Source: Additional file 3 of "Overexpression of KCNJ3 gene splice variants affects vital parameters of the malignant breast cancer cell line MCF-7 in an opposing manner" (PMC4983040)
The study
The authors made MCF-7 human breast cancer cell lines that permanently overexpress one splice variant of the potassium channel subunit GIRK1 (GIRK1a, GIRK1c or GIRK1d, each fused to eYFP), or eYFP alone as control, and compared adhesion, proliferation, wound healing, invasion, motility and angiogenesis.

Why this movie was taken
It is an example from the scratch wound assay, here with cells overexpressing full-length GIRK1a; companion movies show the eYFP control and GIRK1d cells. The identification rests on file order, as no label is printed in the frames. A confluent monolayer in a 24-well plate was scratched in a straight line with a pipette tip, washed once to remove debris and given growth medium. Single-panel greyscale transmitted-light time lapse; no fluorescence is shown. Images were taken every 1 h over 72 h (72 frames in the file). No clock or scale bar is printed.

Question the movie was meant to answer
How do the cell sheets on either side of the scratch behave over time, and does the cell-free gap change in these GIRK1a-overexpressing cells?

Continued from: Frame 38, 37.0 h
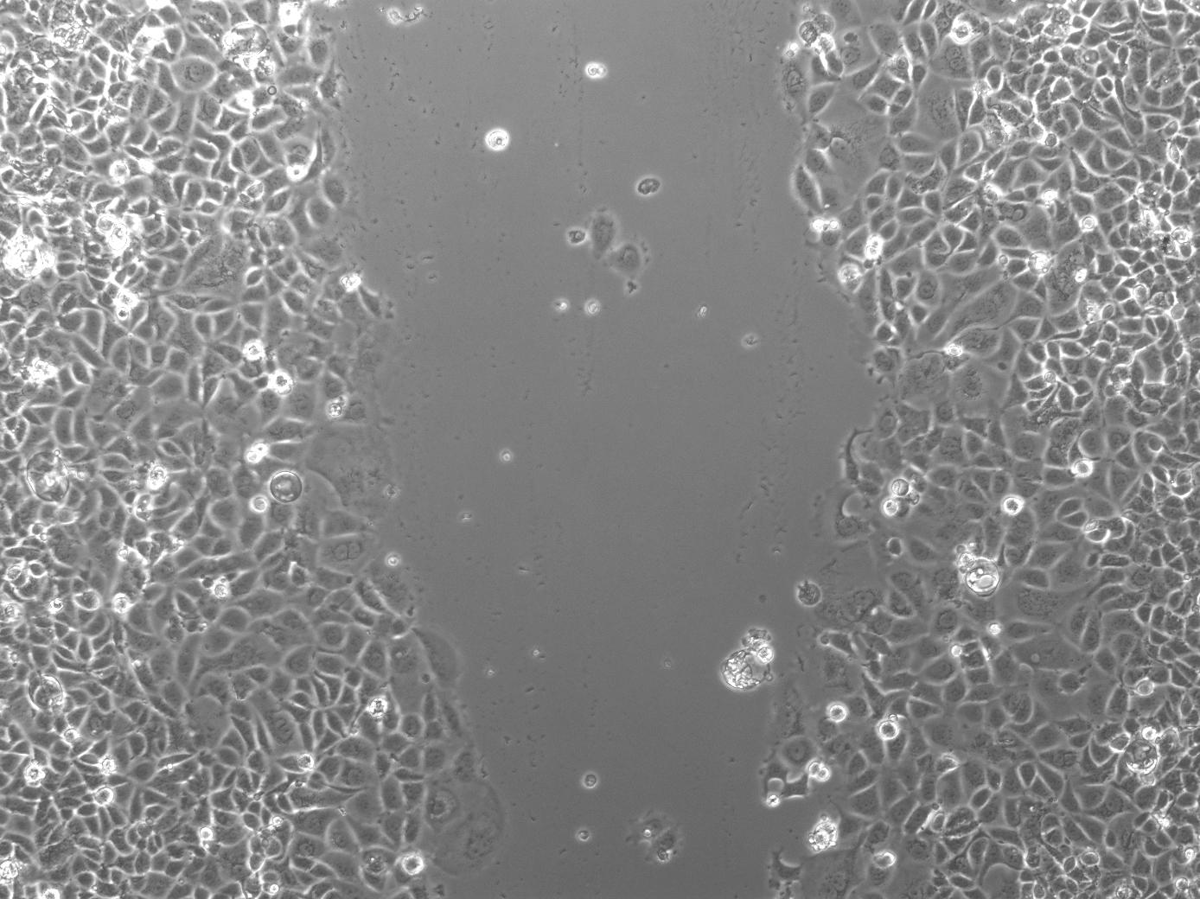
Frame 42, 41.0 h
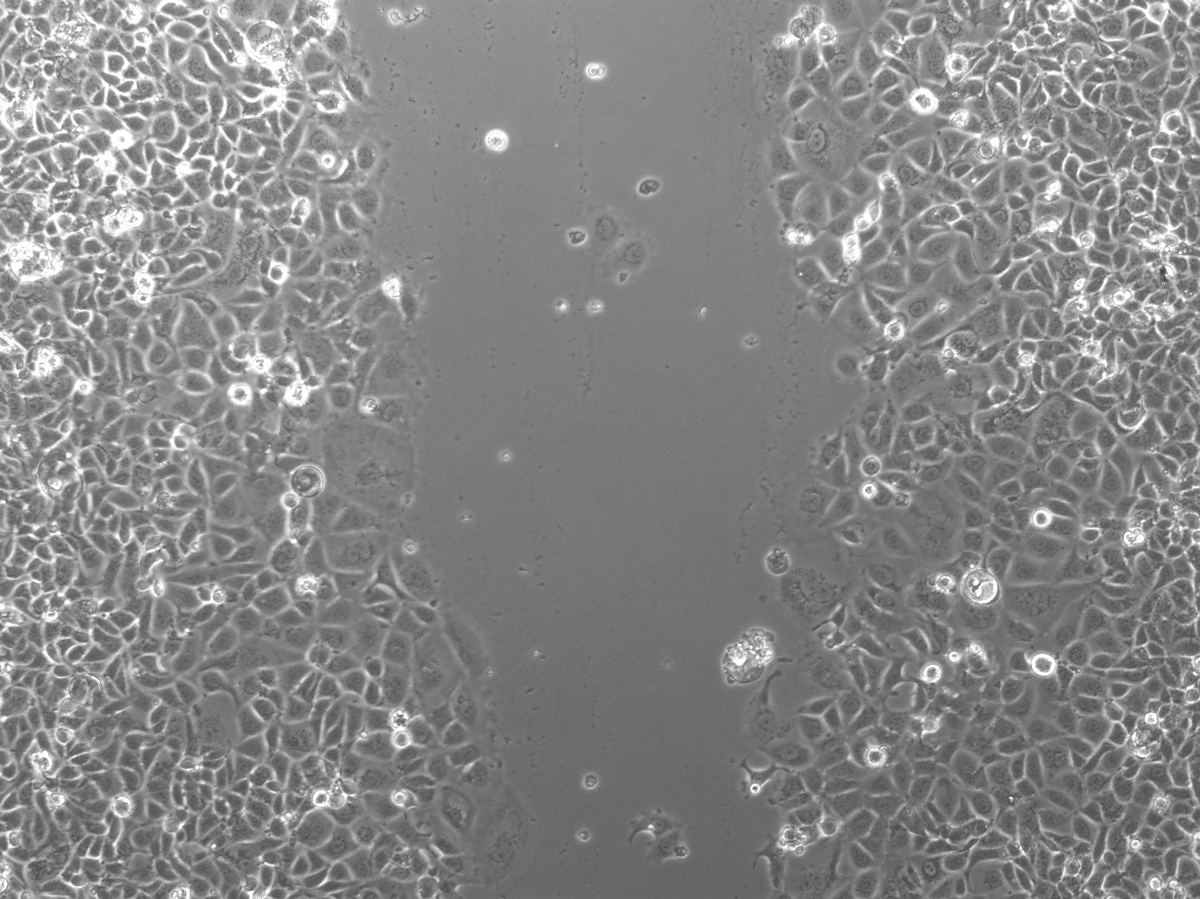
Both sheets keep closing collectively, narrowing the gap by roughly another 8 to 12% in four hours without a clear burst or stall. On the side with the repeated breaches, cells close the small openings near the notch and the concave front fills, so the collapses there are again relieved by spreading. Farther along that border, a curved opening develops by 39–40 h and is much smaller at 41 h. The front has now come up to the refractile cluster that had lain in the gap, and one nearby cell is drawn into a process toward it, suggesting local pulling.

On the opposite side, both broad border cells advance, but only about as far as their neighbours, again consistent with shared traction rather than a few leaders.

Division adds cells close behind the breached margin: a cell that is round at 37 h is replaced at 38 h by a close pair of small cells, which flatten side by side through 41 h. A brighter round cell a few rows deeper behaves differently. It looks double at 38 h but is single again at 39 h and still round at 41 h, so it is stalled in mitosis or losing adhesion rather than dividing then.

In the gap, the two daughters flatten further beside each other without visibly migrating toward either sheet, so they are adherent but add little to closure.

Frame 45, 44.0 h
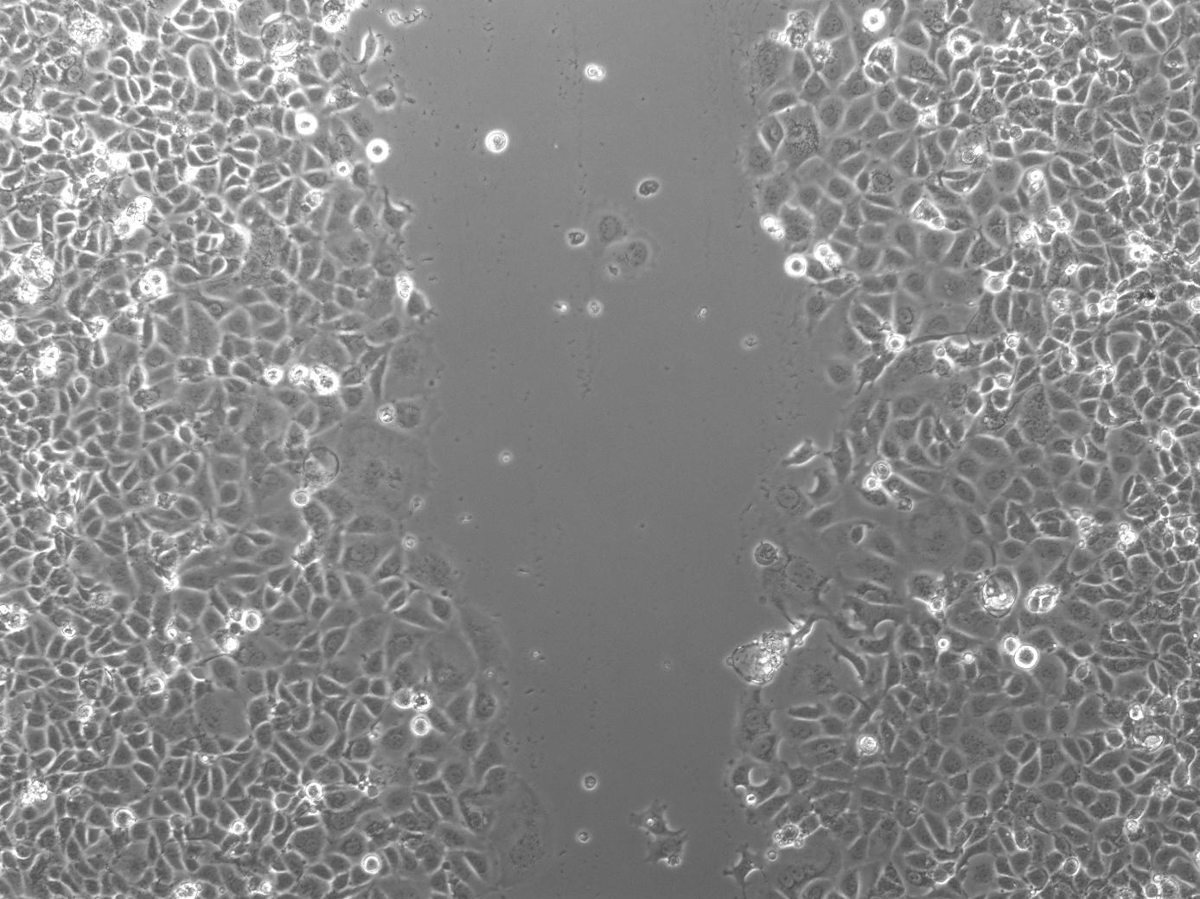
Both sheets keep crawling inward at a similar pace, narrowing the gap by roughly another 10% in three hours, while the repeatedly breached border opens and reseals again. Between the round cell at the front and the refractile cluster, a hole appears at 42 h behind a thin, arched strand. Cells around it look shrunken and concave at 43 h, suggesting retraction as well as forward pulling. By 44 h the arch is gone and the hole mostly covered. The cluster, compact at 41 h, is now angular and joined to the margin by a bright process, so it probably bears tension from adhering neighbours.

Opposite, several border cells toward the upper end are already narrow or angular at 42 h, with concave edges and clear space between them, so retraction also affects this margin, while the broad cells farther down advance with their neighbours.

Several rows behind the breached margin, a bright round cell at 43 h is two-lobed at 44 h, consistent with division. In the gap, both daughters stay flat and side by side.

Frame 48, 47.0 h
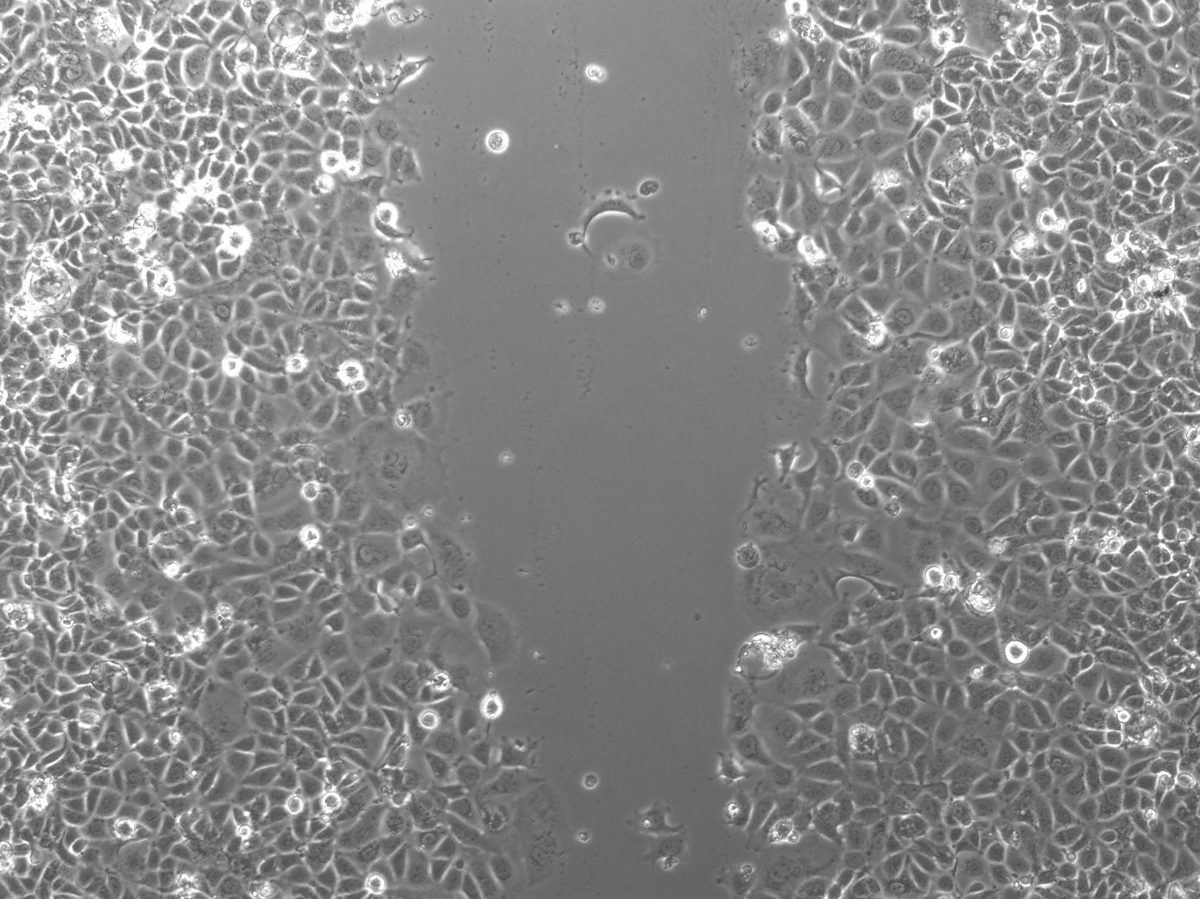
One of the two daughter cells in the gap abruptly retracts while the sheets on either side keep closing. Both daughters are flat until 46 h. By 47 h the one nearer the small round remnants is a thin crescent, with its ends still held and its edge concave toward its sister, which stays spread. Probably its cortex contracted between remaining adhesions; contact with its sister may have triggered this, but early death is also possible. The crescent resembles the arched strands at the sheet margins, yet no sheet pulls on it, which favours retraction as a main cause of those arches too.

The sheets narrow the gap by roughly 10–12%. On the repeatedly breached border, cells open a strand-bounded hole at 46 h beside the round cell at the front and largely cover it by 47 h, while a broad, flat cell fills the margin toward the refractile cluster. Opposite, a round border cell at 44 h is replaced by a spiky body at 45 h and by two closely paired cells by 47 h, consistent with division at the front. Near the upper end, one angular cell lies alone ahead of the margin at 46 h, trailing a thin fibre, and is a spindle back beside it at 47 h, so separation from the sheet was brief. Another border cell farther down is round at 47 h, possibly in mitosis.

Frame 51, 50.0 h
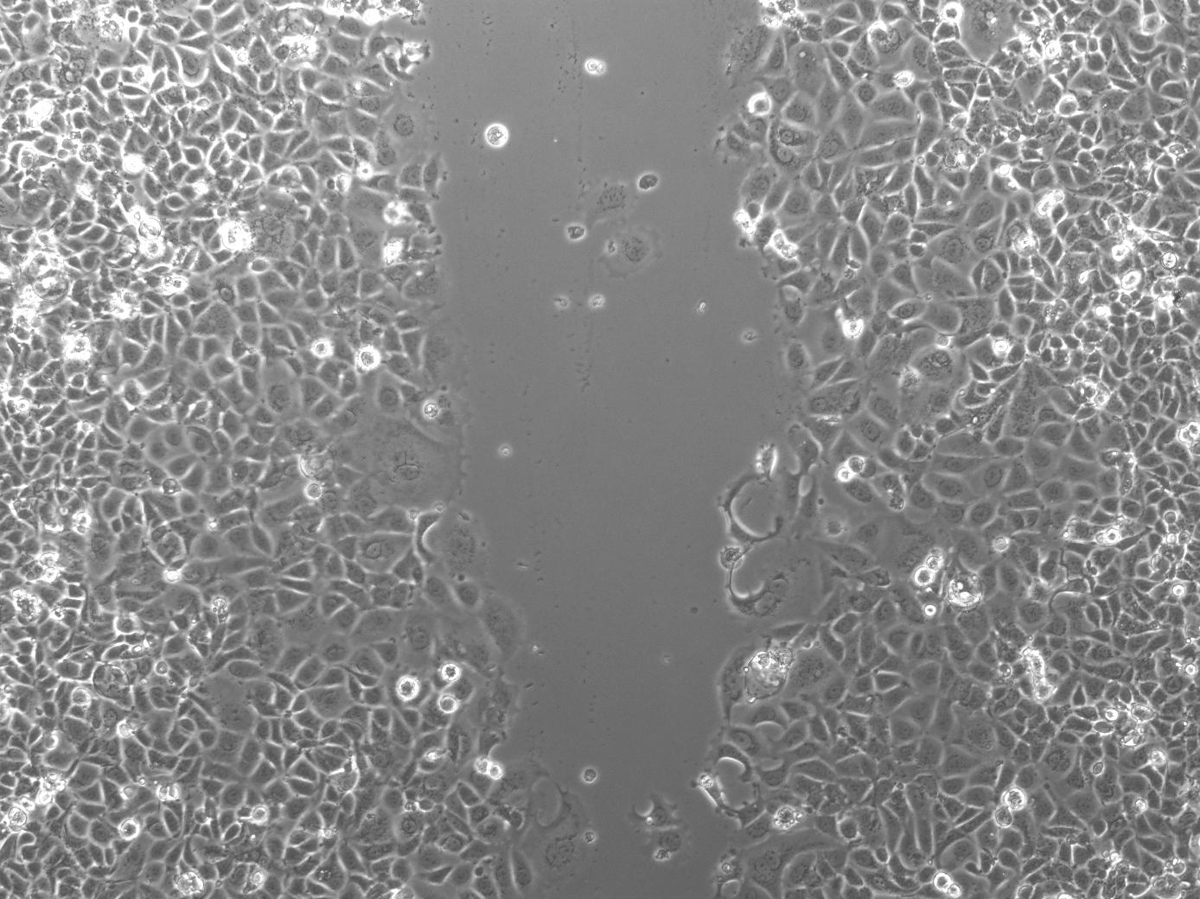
The retracted daughter cell in the gap recovers, so its collapse was reversible rather than early death. It is still a crescent at 48 h, spreads most of the way back at 49 h and is fully flat beside its sister by 50 h, probably by renewed lamellipodial protrusion between adhesions it never released.

The same retraction now seems to affect the repeatedly breached border. A rounded opening appears there at 49 h behind a thin arched strand. The broad, flat cell between the front round cell and the refractile cluster is then drawn into a curved rim by 50 h, and another opening forms farther down. A sheet cell collapsing this way further supports contraction between fixed adhesions, though pull from neighbours may still contribute.

Opposite, upper border cells that were narrow or angular spread again, and a very broad cell extends its lamella. A crescent opening also forms at the lower end of this border. The round cell noted at 47 h becomes joined, spiky bodies at 48 h, one flattening by 50 h while the other stays round, probably an uneven division. At the upper end, a cell ahead of the front is round at 49 h and two small angular bodies at 50 h, a second probable division.

Closure continues regardless, narrowing the gap by roughly another 10%.

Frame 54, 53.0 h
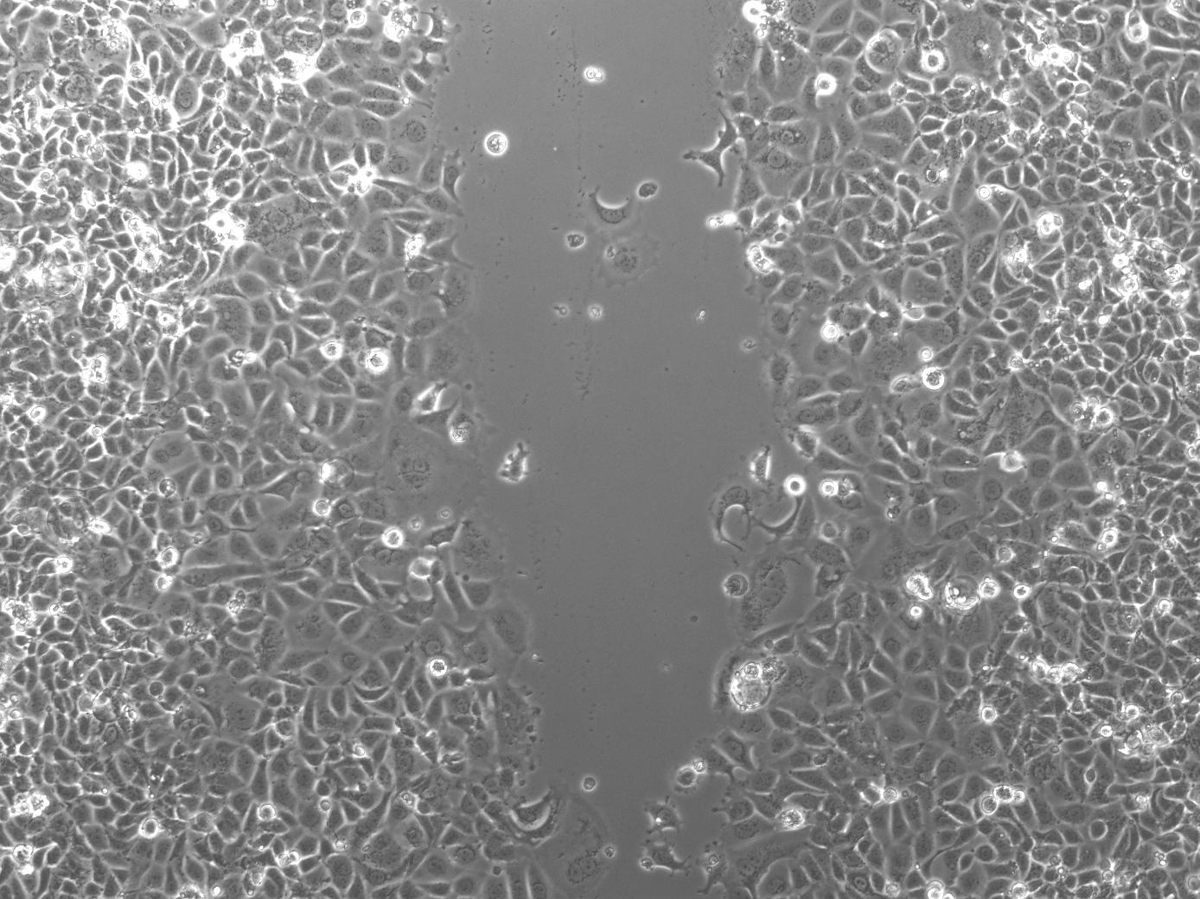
The margin keeps alternating between cell collapse and re-spreading as the sheets advance, narrowing the gap by roughly 12%. In the gap, one daughter cell stays flat through 52 h, then collapses into a crescent by 53 h. It is the cell that collapsed before, but its concave edge now faces away from its sister, which weakens my suggestion that contact between them is the trigger.

On the repeatedly breached border, the broad cell drawn into a rim at 50 h spreads again over the next two hours and largely covers the lower opening, while crescent-shaped cells still frame the one above. Toward the upper end, a front cell bounds a new hole at 52 h and becomes a star-shaped body by 53 h, consistent with contraction between persistent anchorages. Opposite, the low crescent opening shrinks, then reappears, and several upper border cells turn angular.

A round cell appears beside that sheet at 51 h and puts out processes by 53 h, so loose cells can probably reattach. Within the breached sheet, a large flat cell rounds up, perhaps for mitosis, but has not visibly divided.

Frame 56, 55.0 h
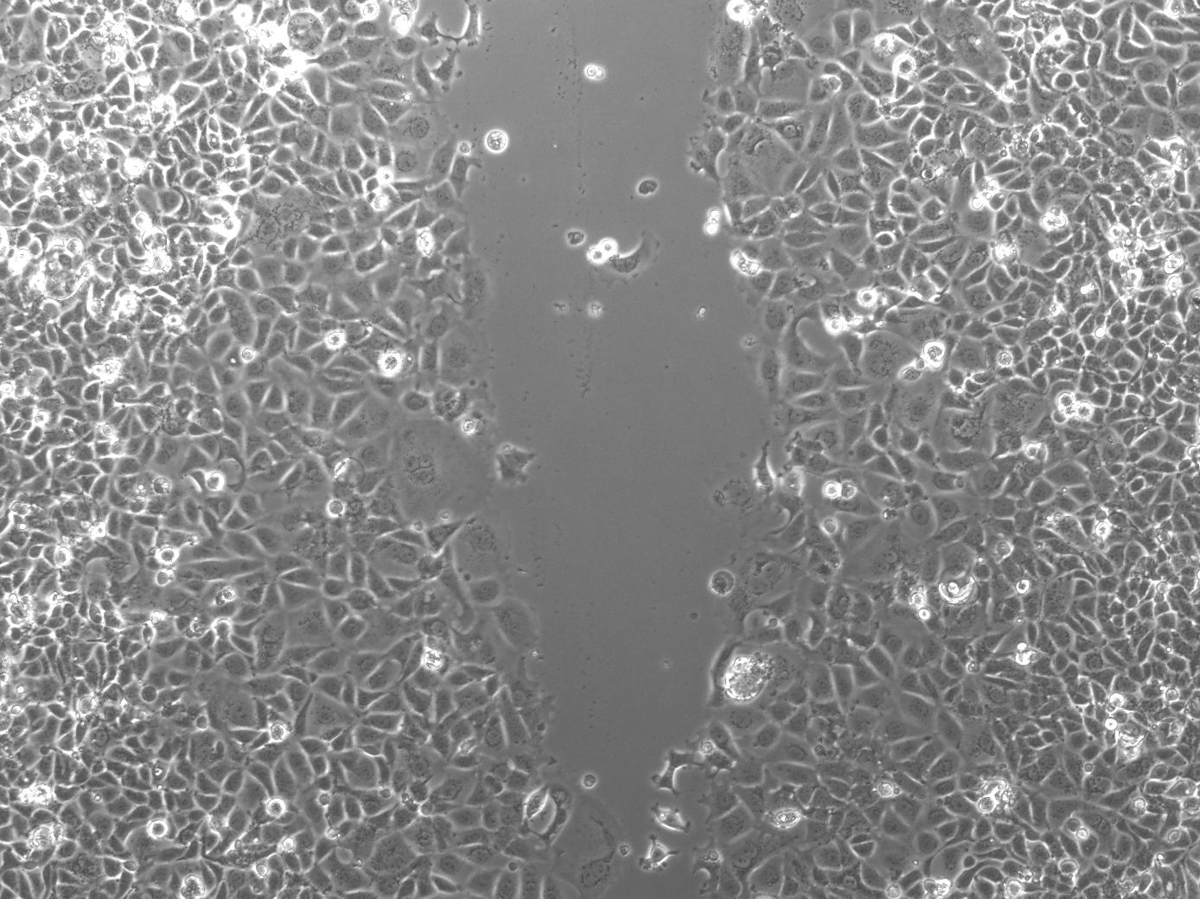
Cells of the isolated pair in the gap now change together. At 54 h one daughter is a spiky crescent while its sister is still flat; by 55 h the upper crescent is gone and a bright two-lobed body lies beside a new crescent at the sister's position. The sister has therefore probably retracted in turn, while the other daughter let go of its anchors and either divided, plausible about 22 h after its birth, or began to fragment. Re-spreading of two bodies would favour division.

On the repeatedly breached border, the star-shaped front cell flattens again by 54–55 h and covers the nearby hole, again showing reversible contraction. Farther down, spreading cells largely replace the arched crescents, but a rounded opening forms just behind the margin by 55 h. Opposite, a cell at the upper end retracts around a new opening, and the lower one persists. The reattached loose cell there spreads further.

The sheets keep advancing, narrowing the gap by roughly 10% in two hours.

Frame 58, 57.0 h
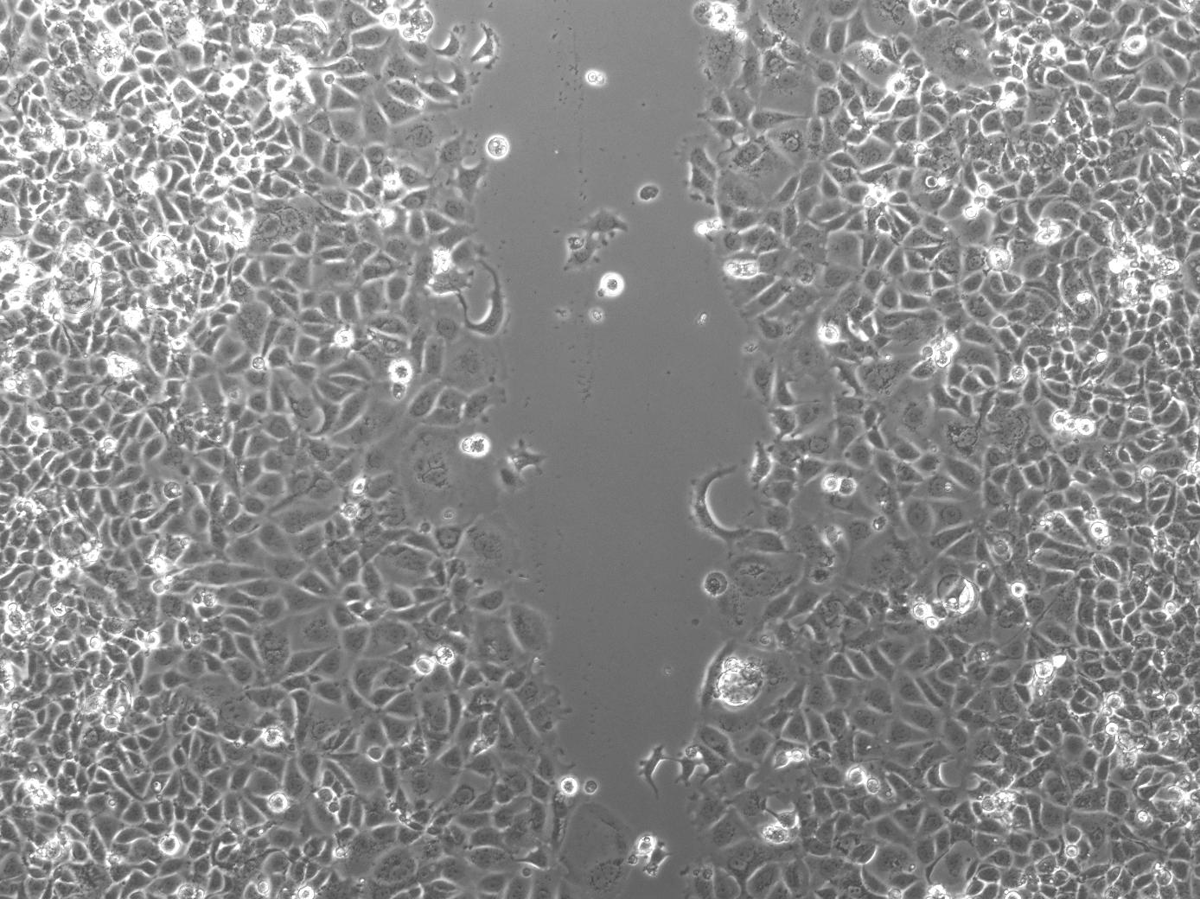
The isolated pair in the gap most likely grows from two cells to three. The bright two-lobed body at 55 h is replaced at 56 h by spiky cells that have regained the substrate, and two angular cells lie there by 57 h. This makes division, about 22 h after that cell's birth, more likely than fragmentation, although crowding beside a small round cell makes the count less certain. The sister goes from crescent to compact star at 56 h and is round and bright by 57 h, perhaps entering mitosis too, or detaching.

On the repeatedly breached border, a broad flat cell above the front round cell collapses within an hour into a large crescent, bowed into the gap and still unrefilled at 57 h. A similar opening starts on the opposite border at 56 h and enlarges by 57 h. These border cells probably keep their forward and end adhesions while their sheet-facing side retracts, with follower tension a possible contributor. The reattached loose cell also shrinks to a star. Closure continues, by roughly 11% in two hours.

